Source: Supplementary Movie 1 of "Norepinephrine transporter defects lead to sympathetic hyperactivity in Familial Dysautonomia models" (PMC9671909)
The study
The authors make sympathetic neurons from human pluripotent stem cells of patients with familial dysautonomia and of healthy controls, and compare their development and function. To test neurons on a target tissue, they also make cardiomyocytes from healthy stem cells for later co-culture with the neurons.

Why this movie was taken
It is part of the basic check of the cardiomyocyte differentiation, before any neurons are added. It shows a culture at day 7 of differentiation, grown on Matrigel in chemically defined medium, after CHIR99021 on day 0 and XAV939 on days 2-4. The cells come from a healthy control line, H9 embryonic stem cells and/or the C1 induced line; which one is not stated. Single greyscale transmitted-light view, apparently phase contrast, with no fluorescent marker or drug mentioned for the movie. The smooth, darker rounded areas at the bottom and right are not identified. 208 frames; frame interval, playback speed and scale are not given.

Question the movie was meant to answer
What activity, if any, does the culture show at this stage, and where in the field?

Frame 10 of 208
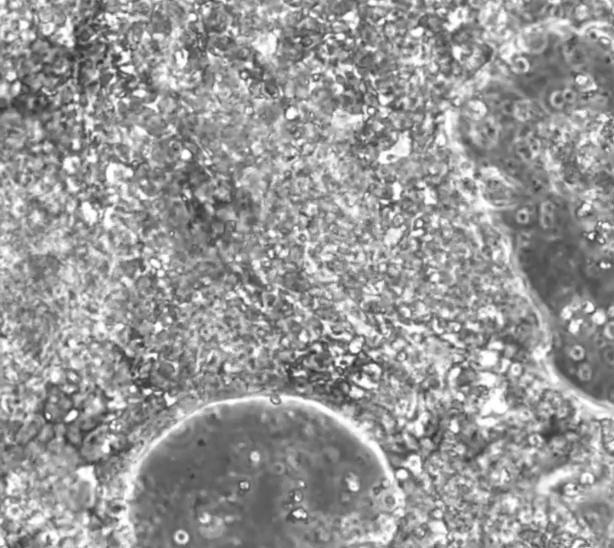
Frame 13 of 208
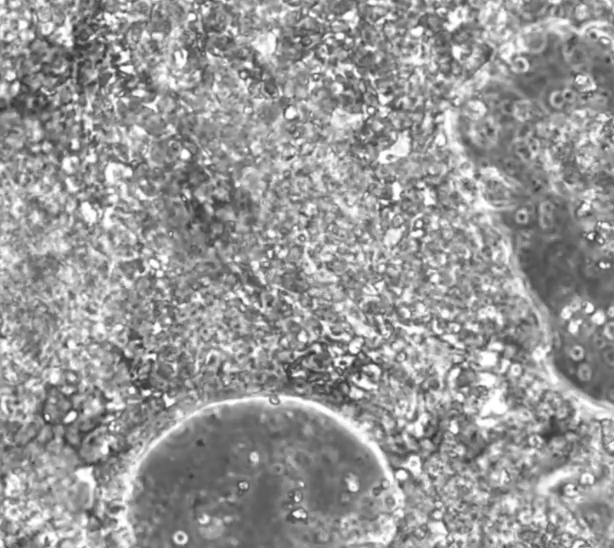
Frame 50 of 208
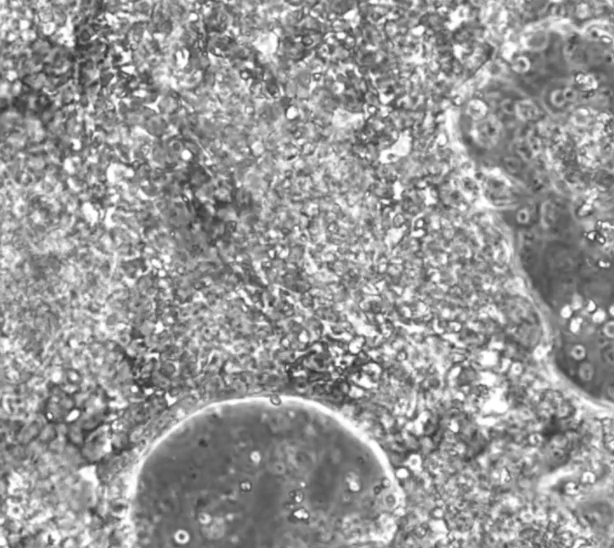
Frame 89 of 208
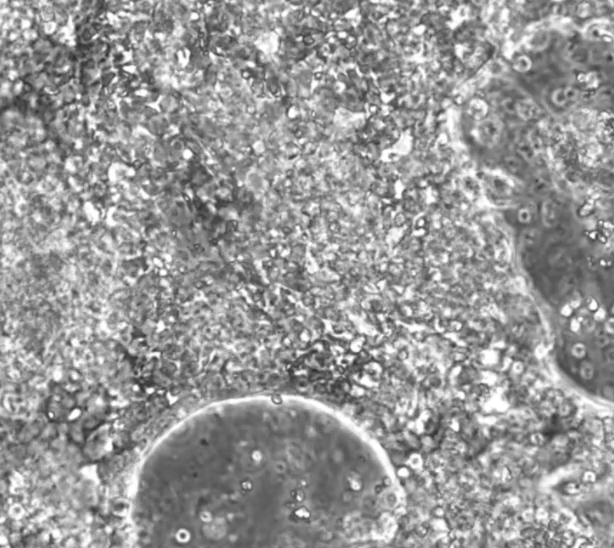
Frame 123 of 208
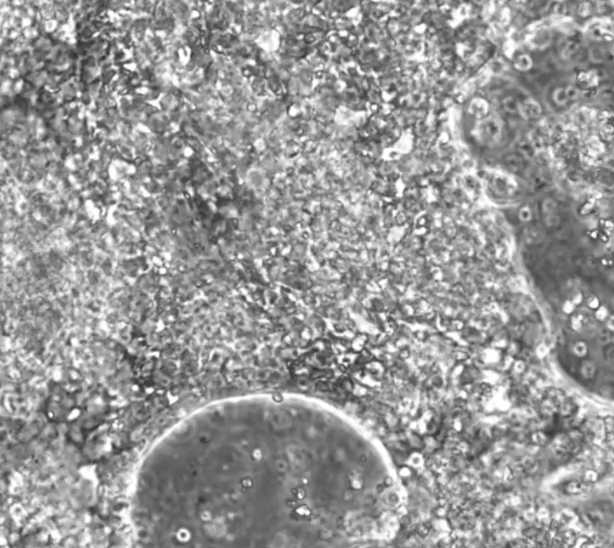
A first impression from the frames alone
The pacemaker seems to slow in one step, not gradually. Contractions peak near frames 19, 30, 41 and 52, about 11 frames apart. They then peak near 65, 78 and 91, about 13 apart, and stay at about 12-13 for most of the movie. The kymograph sawtooth widens at the same point. Steady cooling or run-down should lengthen the cycle progressively. A jump between two nearly constant values fits better with a change of leading pacemaker, a change in coupling to a second pacemaker, or a switch between two calcium-clock or membrane-clock states. The wave keeps the same order, so a new leader would have to lie close to the old one or beyond the field edge. Peak timing is good to about one frame, so a short ramp over two beats cannot be excluded.

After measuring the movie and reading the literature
Beat slows abruptly, but the movie clock wobbles
After about frame 50 this beating heart-cell sheet takes more movie frames per beat, but the frames are unevenly spaced in time and most of the extra frames fall in relaxation rather than near rest, so a pacemaker switch is not shown.

Two limits come first. The movie has no timestamps and no sister movie, so real time cannot be recovered. And in the strictest correction of the frame clock, a step is no longer clearly better than a steady trend (p = 0.14).

The first reader counted frames correctly. Beats are about 11.1 frames apart for four intervals, then 12.5, 13.8 and 12.6, later about 12-13, and 11.6 at the end. All 12 later intervals exceed the longest early one, and every region shows the same series. It is a jump with overshoot and partial recovery, rather than two steady rates.

Frames are a poor clock here. Frames 2 and 3 are identical. During contraction, when tissue moves fast, 9 of 58 frame-to-frame movements are about half size and 49 about full size, with none between; in all nine, all four quadrants are reduced together. Uneven frame capture explains this better than tissue behaviour; that is an inference.

Correction shrinks the effect. Removing a hand-picked set of half-steps leaves about 12% lengthening; removing every apparent half-step leaves about 7%, with 11 of 12 later intervals still above the early maximum. The latter can erase real slowing of relaxation (simulation). Equally, some near-stalls (frames 68, 83, 109, 135) appear across all quadrants at once, as near-duplicate frames would. Timing alone remains possible.

Where the frames are added matters. Relaxation grows from 3.26 to 4.41 frames, while near-rest time does not (2.21 to 2.06; longer than any early beat in 0 of 12). Contraction also grows a little, 3.68 to 3.93, and after strict correction relaxation's share is smaller. A slower pacemaker would normally lengthen the pause (established knowledge). The left side leads the right in 17 of 17 beats. Raw delays rise slightly (p about 0.05), mostly removed by clock correction. So a new leader is not shown, though one outside the field is untested, as are clock states, coupling and temperature.

The paper shows this field as a still and says the cells beat at day 7; I found no interval series or frame rate. Spontaneous interval variability is known in human stem-cell-derived cardiomyocytes, and abrupt shifts of origin in mouse monolayers. The finding is at most one ordinary fluctuation in one sheet, partly made by the frame clock. The original timestamped file would settle it.

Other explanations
1. Entirely frame timing; about 35%. For: two-valued step sizes, near-stalls in all quadrants at once, and apparent short steps at 68, 70, 71, 73 and 76 inside the longest interval. Against: about 7% lengthening survives the strictest correction, and the extra slow frames sit mainly in one part of the beat. Not excluded.
2. Change of leading pacemaker or its coupling; about 7%. For: abrupt in frame counts; abrupt origin shifts are published in murine monolayers; the raw top-right minus top-left delay rises slightly, 1.60 to 1.87 frames (p = 0.051), and bottom-right minus top-left 0.84 to 1.11 (p = 0.046). Against: top-left leads top-right and bottom-right in 17 of 17 beats; after clock correction the top-right delay is 1.54 then 1.64 (comb: 1.60, 1.64); near-rest time lengthens in 0 of 12 later beats. A leader beyond the field is untested.
3. Switch between membrane and calcium clock states; about 3%. Untested: no voltage or calcium.
4. Cooling or run-down; about 5%. For: cooling slows these cells, and a steady trend is not rejected in the strictest correction. Against: raw intervals recover from 13.8 to 11.6. Temperature is not given.

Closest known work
Nearest: PMC6773847 (opened by keyword), beat-rate variability in spontaneously beating hESC- and hiPSC-derived cardiomyocytes on MEA, citing Mandel 2012. Same: the interval varies without intervention being needed. Differs: embryoid bodies of about 4 weeks, electrical recording at 37 °C with a reliable clock. Left as new: at most one abrupt change in a day-7 sheet seen by motion, which the frame clock leaves in doubt.
PMC6403385 (opened by keyword): hiPSC-CM aggregate intervals fluctuate with long-range correlations and are sensitive to small changes in temperature and other conditions. Differs: 30-minute MEA recordings.
PMC9541716 (opened by keyword): murine monolayers with abrupt, unpredictable changes of activation origin; nearest to the proposed mechanism. Differs: mouse cells, electrodes; here no change of order is seen.
PMC4452796 (opened by keyword): rat monolayers, interval instability and number of activation sites vary with substrate.
PMC10098744 (opened by keyword): hiPSC-CM beating slows on cooling.
PMC3984432 (search listing only, not opened): video beating analysis of single hiPSC-CMs.

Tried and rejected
The seven-harmonic closed-curve fit overshot where samples are sparse and gave backward steps at frames 70-71; replaced by a four-harmonic, arc-length fit without backward steps. A phase scale from sample density first revealed the half-steps but is partly circular. The impression that half-steps recur every 5.14 frames is hand-picked (38 events, gaps 3-7); a period search did not find it, its best value being 12.31, close to the beat and barely above the null's 95% level. Frame sharpness showed only beat-range periods, so no separate keyframe cycle. A large frame-rate change is not supported by full-step speeds. Sentences in my first draft on '64 of 64' half-steps and a '12-harmonic' fit were wrong and are withdrawn.

